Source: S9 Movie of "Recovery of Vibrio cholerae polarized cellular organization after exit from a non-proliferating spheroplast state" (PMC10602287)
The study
Vibrio cholerae is normally a curved rod-shaped bacterium. In the presence of L-arabinose it turns into non-proliferating, wall-deficient round cells called spheroplasts. The authors wash the L-arabinose away and film single cells to study cell shape, cell-wall synthesis and internal organization afterwards.

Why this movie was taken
It is one of the basic descriptive movies of spheroplasts after L-arabinose removal, without added antibiotic. The cells are derivatives of strain N16961 (the exact strain is not given for this movie), in M9 minimal medium at 30°C, apparently on an agarose pad. It is a single grey bright-field panel with no fluorescent marker; the paper's method reconstructs each bright-field image from a stack of 32 images taken from 1.6 µm below to 1.6 µm above the focal plane. One frame every 5 min, 85 frames, so about 7 h. No clock or scale bar is visible in the frames seen, and the delay between washing and the first frame is not given.

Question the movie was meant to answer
What happens to the shape, size, surface and number of cells over time after L-arabinose is removed, and when does each change occur?

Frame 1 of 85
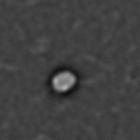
The system is a single *Vibrio cholerae* cell that has lost its rod shape and must now rebuild it, or fail to. In a normal cell, a thin peptidoglycan mesh between the inner and outer membranes carries turgor and holds the curved-rod form. From other work on rod-shaped bacteria, MreB-guided synthases insert new wall along the sides, FtsZ organizes wall synthesis at the division site, and the periskeletal protein CrvA bends the *Vibrio* rod. L-arabinose disrupts this state, leaving a non-proliferating spheroplast bounded mainly by its membranes. Washing it out tests whether the cell can regain wall, growth, polarity and division without an intact rod as a template.

At the start the cell is alone, compact and intact, with a smooth, closed outline and no visible bud, constriction or lysis. It is slightly oval rather than a perfect sphere, so some residual wall, or early wall repair, may already hold it out of round, since the delay after washing is unknown. Its interior is somewhat denser in optical contrast near the edge, with two peripheral patches; these might be uneven cytoplasm or polar material, but without a marker, and after focal-stack reconstruction, I can't assign them. Wall content and viability also remain unseen.

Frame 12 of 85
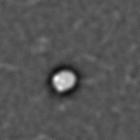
The spheroplast is still in a lag: over about 55 min it stays intact but neither grows, elongates nor divides. A walled *V. cholerae* cell in minimal medium at 30°C would be expected to enlarge clearly in that time, so this cell is probably still restoring its envelope and wall precursors before net growth resumes.

The one lasting change is local. Within the first 10 min or so the smooth oval gains a blunt corner on one side, which persists while the rest of the outline stays rounded. A fluid membrane under even turgor should round up, so the envelope is probably mechanically uneven, through residual or newly made peptidoglycan or outer-membrane stiffness. It is too small to call a bud or new pole.

The dense patches shift around the periphery between time points, which weakens my earlier idea of fixed polar material. The brighter interior partly follows the background, so I don't read it as mass gain.

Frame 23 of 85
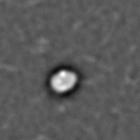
The lag is ending: the cell begins to enlarge slowly, first by rounding out and then by elongating. From about 60 min it widens across its short axis, by roughly a tenth by 90 min, while its long axis hardly changes. Its outline gains about 10% in area and becomes nearly round. Only from about 95 min does growth turn directional: the long axis extends by roughly a tenth by 110 min, the short axis stops widening, and the body becomes a short oval again. Near-isotropic growth would be expected if wall is added or yields without a preferred direction, and the switch suggests that synthesis is then becoming uneven. Slight turning or flattening of an uneven cell could look similar, and without a wall marker I can't separate them. It is not yet a rod, and there is no constriction or division.

The blunt corner rounded off within about 10 min, so it was not the lasting stiff site I proposed. A dense patch now sits at a different edge, where the outline bulges slightly in the last 10 min or so. This could be a local envelope deformation or packed cytoplasm, but such patches have moved before.

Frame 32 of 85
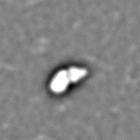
The cell has restarted directional growth and is now dividing, before regaining a rod shape. Between about 110 and 130 min, one end of the oval draws out into a blunt point. From about 140 min a constriction crosses the body, indenting both flanks and deepening by 155 min, when a thin line of low contrast separates a larger rounded lobe from a smaller wedge. The whole body is now about one and a half times as long as at 110 min and the rounded lobe is narrower than the original oval, so this is not simple swelling.

A narrow, straight boundary across the whole body looks more like septation than a membrane bleb. FtsZ-directed wall synthesis is probably involved, which would mean the division machinery can work in an irregular cell. The unequal lobes suggest imprecise placement. I can't tell whether the cytoplasms have separated.

The slight bulge by the dense patch did not become the growing tip, which arose at another end.

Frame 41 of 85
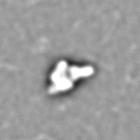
The two halves are now reshaping separately, and rod-like growth is returning as local outgrowths rather than by the whole body narrowing. The wedge's pointed tip becomes a blunt, nearly parallel-sided arm by about 180 min and is longer at 200 min, while its base by the boundary stays broad. In other rod-shaped bacteria, MreB-guided synthesis can extend such arms from misshapen cells; that is probably happening here.

The larger lobe first broadens, then loses its smooth outline: a knob forms beside the boundary by 170-180 min, its far flank becomes notched by 185-190 min, and a thin, fainter projection appears there by 200 min. Several competing growth sites, or new septa, could explain this, but membrane blebbing could too, especially for the faint projection. Changing image contrast prevents me from reading its patchy interior as lysis.

The boundary widens into a gap on one side, strengthening the septation reading, though the halves still touch and cytoplasmic separation remains unproven.

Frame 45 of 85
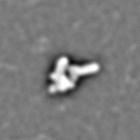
The cell is now rebuilding rod geometry at two sites at once, while its old rounded body becomes a shrinking share of the whole. Over these 20 min the wedge's arm lengthens steadily by about a fifth without widening, and the larger lobe's knob draws out more modestly into a second blunt, parallel-sided arm. Elongation at constant width suggests wall that resists turgor sideways, probably made by MreB-guided synthesis; in spherical *Bacillus subtilis*, rods likewise emerge from small bulges with oriented MreB motion (PMC5854468).

The faint projection stops extending: it becomes a small bead by 205 min and then neither grows nor detaches. The bead is about three-quarters as contrasted as the body or more, whereas a periplasm-filled swelling in another movie of this study is no brighter than its surroundings. It therefore probably holds cytoplasm, and a pinched, minicell-like compartment or a stalled branch fits better than an empty membrane bleb. The small flank knob above it sharpens as the notch deepens, so its nature remains open.

The gap between the halves opens into a clear hole, but they still appear to touch at its lower edge. Separation is advancing unevenly, and whether the cytoplasms are already separate remains unproven.

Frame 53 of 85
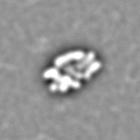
The rebuilt arms are now dividing, so the misshapen body is releasing rod-shaped offspring instead of having to become a rod itself. The wedge's arm narrows partway along by 235 min, kinks there at 240 min, and by 245 min its outer segment lies folded back beside the stub as a short rod. A hinge followed by such abrupt rotation fits a septum splitting unevenly, as in other walled bacteria; simple bending would not leave two separate segments. The larger lobe's arm separates almost at the same time: its base has narrowed by 245 min and a break is clear by 250 min, after which it keeps lengthening as a gently curved rod. CrvA might contribute to that curve, but crowding or uneven growth could too.

The flank knob broadens into a blunt lobe, so it was probably a growth site, while the bead stays small. The remaining wedge and stub turn much fainter at 245 min and stay so. Lost cytoplasm is possible, but tilt or contrast reconstruction could explain this; I can't call it lysis.

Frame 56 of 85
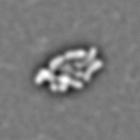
The rods released from the misshapen body are now behaving like ordinary *V. cholerae* cells: the curved rod that grew from the larger lobe divides near its middle. It is still continuous at 260 min, has a waist by 270 min and a clear break by 275 min, leaving two rods of similar length. Earlier divisions cut irregular bodies unequally, so this suggests that a regular rod shape again helps place FtsZ, probably through Min and nucleoid-occlusion cues, though neither is visible here.

The older body keeps fragmenting and sprouting. Its flank lobe lengthens into a bent arm while the bridge to the central mass thins, probably an approaching separation, and a short arm extends from the opposite side of that mass. The bead remains small.

The wedge's stub also lengthens, so at least that part is probably alive, which weakens the lysis reading. The general loss of brightness at 275 min follows the image contrast, not cytoplasm loss.

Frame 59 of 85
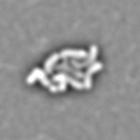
The colony is now mainly elongating, and the last misshapen part is being drawn out into arms. The two rods born from the curved rod each gain about a fifth to a quarter in length over 15 min at roughly constant width, with no new clear break. Such steady growth contrasts with the early lag and suggests that their sidewall synthesis now keeps pace with biomass, presumably through MreB-guided insertion. A third rod, on the wedge's side, lengthens similarly and bends at its narrow middle, perhaps an approaching division.

The bent arm from the flank lobe pulls outward, and the bridge to the central mass is replaced by a gap between 280 and 290 min, as expected. Its inner end now meets the bead, which also adjoins a hooked branch of the central mass. The bead may therefore be part of a branch or a small compartment between two cells, weakening the simple bleb reading. Growth of crowded neighbours probably pushes the arms apart. The pale interior among the rods persists; its identity is unclear.

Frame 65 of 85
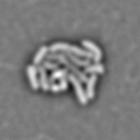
The recovered lineage is now in repeated rod growth and division. The two sister rods born at about 275 min both divide near 305 min: one narrows and breaks near its middle, while the other splits into a straight rod and an inner segment that folds toward the colony. Their near-synchrony fits inherited similar size and growth state, although the roughly 30 min interval may include division delayed in their long parent.

The flank lobe's bent arm sharpens at its kink and resolves into two side-by-side rods by 320 min, and the wedge-side rod separates at its bend by about 310 min. Another rod lengthens and curves over its neighbours, probably deflected by crowding.

The inner segment fades as neighbours surround it, so faintness in the pale interior probably reflects crowding or reconstruction; this further weakens the lysis reading. The bead parts from the arm but stays with the hooked mass, favouring a branch tip. That mass closes toward a loop with little growth, so shape recovery remains uneven.

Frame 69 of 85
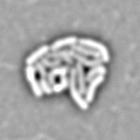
The lineage has moved into steady growth as a packed microcolony, with most cells elongating and no clear new division among the exposed rods. Edge rods gain roughly a third in length over 20 min at near-constant width. That implies a doubling time of about 50 min, though this is only a rough estimate, and suggests that wall synthesis keeps pace with biomass. The two rods separated near 305 min on the outer arc stayed end to end, looking almost like one arching rod, and now slip out of line at 325-330 min. By 335 min one lies on the rim and the other is tucked beneath an adjacent curved rod. Each has grown by roughly half since that division, so this is sliding of existing daughters, probably because growth pushes their new poles past each other.

Crowding now seems to set cell arrangement: two inner rods swing side by side, others bow, and a gap opens between two rods at the colony edge.

The hooked mass closes into a nearly complete ring without clearly enlarging or sending out a new arm, and the bead becomes part of it. That supports the branch-tip reading. The ring might lack organized elongation, but it shows no sign of lysis; its stronger brightness at 340 min follows the overall image contrast.

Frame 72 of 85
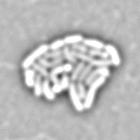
The microcolony has entered a new wave of division, as expected if the rods born around 305 min have roughly doubled in mass. By 350 min two long rods on the outer arc each break near the middle, and a rod on the opposite flank splits with one half slipping inward. By 355 min two parallel inner rods also divide; their inner halves swing to line up with neighbours and the gap beside them closes. The roughly 45-50 min interval supports my doubling estimate, and mid-length breaks suggest that FtsZ placement is again well controlled. Other long rods remain undivided, so synchrony is only partial. Division probably releases strain in bowed rods, letting growth pressure pivot the daughters.

The misshapen ring opens between 345 and 350 min into a hook with a beaded tip and narrowed segments. Its near-closure was therefore probably contact, not fusion, and it may be dividing, which weakens my suggestion that it lacks organized elongation.

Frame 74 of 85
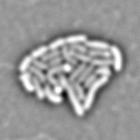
The division wave continues, and the last misshapen cell appears to be breaking up into smaller parts. The longest undivided rod on the colony rim shows a mid-length break at 360 min; by 365 min its two halves meet at an angle, as if division let outward growth pressure pivot them. The colony widens by about a twentieth along each axis in 10 min. Its footprint thus gains only about 8%, roughly half of what a 50 min doubling would give, so some growth is probably filling gaps or tilting cells out of plane, unless the crowded interior is slowing.

The hooked cell changes mainly after 360 min. Its body becomes a slimmer J, close to rod width, with a round, bright bead at each end, while its short inner branch parts from the lower end and lines up with the neighbouring straight rod. This strengthens the view that it is dividing. The beads are probably small, minicell-like compartments from septa placed near the ends, but short cells tipped upright by crowding would look similar. Their brightness stands out partly because image contrast dropped, and I can't tell whether they contain DNA or can grow.

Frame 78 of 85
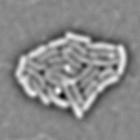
Steady elongation again dominates, and the microcolony closes its open flanks as cells grow into each other. Between 365 and 385 min several rim rods lengthen by about a quarter to a third at near-constant width, consistent with the earlier 50 min estimate. The colony outline widens only about 7-8% per axis, partly because growth also fills notches: rods beside the two flank gaps lengthen and meet their neighbours. One outermost rod pivots steadily, one end pushed outward, probably by pressure from within.

The clearest division is early: the long bent rim rod breaks at its kink by about 375 min, while the hooked segment at its inner end separates and lines up with the inner rods.

The former J's outline blurs into the surrounding rods. Its upper bead becomes oval by about 375 min, favouring a short cell that is growing or tipping flat over an inert minicell; the lower bead stays round, so its identity remains open.

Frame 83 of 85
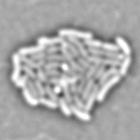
The microcolony is entering another division wave, about 45-50 min after the last, as expected from the doubling estimate. The long curved rod capping one end kinks at 395 min and is two segments by 400 min, the outer one swinging outward. A neighbouring rim rod breaks near its middle by 405 min, and a rod at the pointed end probably divides too: its outer part turns to lie across the edge by 410 min. Division seems to create hinges that let growth pressure pivot the daughters. Another rim rod simply lengthens by about a third.

The colony widens only 5-7% per axis, but rods also close interior gaps and form a parallel stack beside the upper bead by about 395-400 min. Some growth may push cells out of plane, so its outline probably underestimates biomass.

Neither bead elongates or divides, which weakens my growing-cell reading of the upper one; small inert compartments or upright cells remain possible. The bright patch between them could be tilted or overlapping cells.

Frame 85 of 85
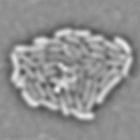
The division wave continues to the end of the movie, with the packed microcolony still growing. The long rod capping the flat rim shows a break near its middle by 415 min, and by 420 min its halves are separate and slightly angled. Beside it, one of two end-to-end rods slips inward past its neighbour, and the rod at the pointed end keeps pivoting along the edge. The colony gains only 2-3% in width, so growth pressure is probably also being relieved by rearrangement and perhaps out-of-plane tilting.

The upper bead becomes a short rod between 410 and 415 min and is still one at 420 min. Growth at a 50 min doubling time could not do this in 5 min, so it was most likely a rod standing upright that tipped flat, which argues against my inert-compartment reading for it. The lower bead stays round and unresolved.

Overall, one spheroplast showed little growth for about 60 min, rounded out, elongated from about 95 min, divided irregularly from about 140 min, and released rods from about 245 min. Rod shape thus returned mainly through outgrowth and division, with no lysis I can identify.

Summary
This *V. cholerae* spheroplast recovers by making rods from local outgrowths and dividing them off, while its old rounded body is gradually broken up. For about 60 min the cell stays compact with little growth, probably restoring its envelope and precursors. It then rounds out, gaining about 10% in outline area by 90 min, and elongates only from about 95 min. A constriction crosses it from about 140 min, before any rod exists. By 200 min the unequal halves carry arms and knobs. The arms lengthen at near-constant width, as expected if MreB-guided wall synthesis has resumed, and rods separate from about 245 min. These rods elongate and split near mid-length, suggesting that FtsZ placement is again well controlled. Later division waves near 305, 350 and 400 min fit a roughly 50 min doubling time. After about 355 min the colony footprint doubles more slowly, in roughly 80-90 min, although exposed rim rods keep their pace, so gap filling, tilting or slower inner growth must account for the difference. By 420 min one cell has become a packed microcolony of several dozen rods, arranged by growth pressure and by daughters sliding and pivoting after division. I identified no lysis. Wall synthesis, MreB and FtsZ are inferred, not seen.

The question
Shape goes from smooth oval (frame 1) to nearly round (about frames 16-19), to lobed and constricted (about frames 29-32), then to an irregular body with arms (frame 41), then mostly rods (frames 59-85). Size barely changes until about frame 12, then rises steadily, first by rounding and from about frame 20 by elongation. The surface is smooth apart from a brief blunt corner, then gains knobs, a notch and a bead around frames 35-42. Number stays at one until septation near frames 29-32, then rises to several dozen by frame 85.

The movie answers the question clearly for this cell's broad sequence, but only partly overall. It follows one cell, the delay after washing is unknown, cytoplasmic separation cannot be timed, and late overlap prevents exact counts. Two companion movies of recovering spheroplasts (S8 and S10) show the same rounding and then elongation, but only after about 3.5-4.5 h of constant size on film, so the short lag here is not typical.

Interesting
1. The cell begins dividing before it becomes a rod, with unequal lobes (frames 29-32). Division machinery may recover before, or independently of, rod geometry. The order is clear for this cell but may vary: in the companion movies, lobes or arms appear before or along with the first constriction. In the FtsZ-RFPT movie of the study, FtsZ gathers in a still irregular cell close to where a boundary later appears, which supports but does not prove the mechanism. Image FtsZ with a fluorescent D-amino acid and a membrane dye, and inhibit MreB during recovery.

2. Rod width first returns in local arms (frames 41-45), so a few wall-synthesis sites may seed new rods. The outgrowth is clear; the seeding is a guess, though round *Bacillus subtilis* cells do regenerate rods from small bulges with oriented MreB motion (PMC5854468). Track MreB and pulse-label peptidoglycan to see whether synthesis concentrates there before arms emerge.

3. A misshapen remnant persists beside normally growing rods (hooked at frames 59 and 72; probably the bright cluster at frame 85). Old envelope may be inherited unequally and delay recovery. Confidence is moderate, because crowding obscures the late remnant and its bead could be an upright cell. Label old envelope before washout, add a DNA marker, and compare lineage growth rates across many spheroplasts.

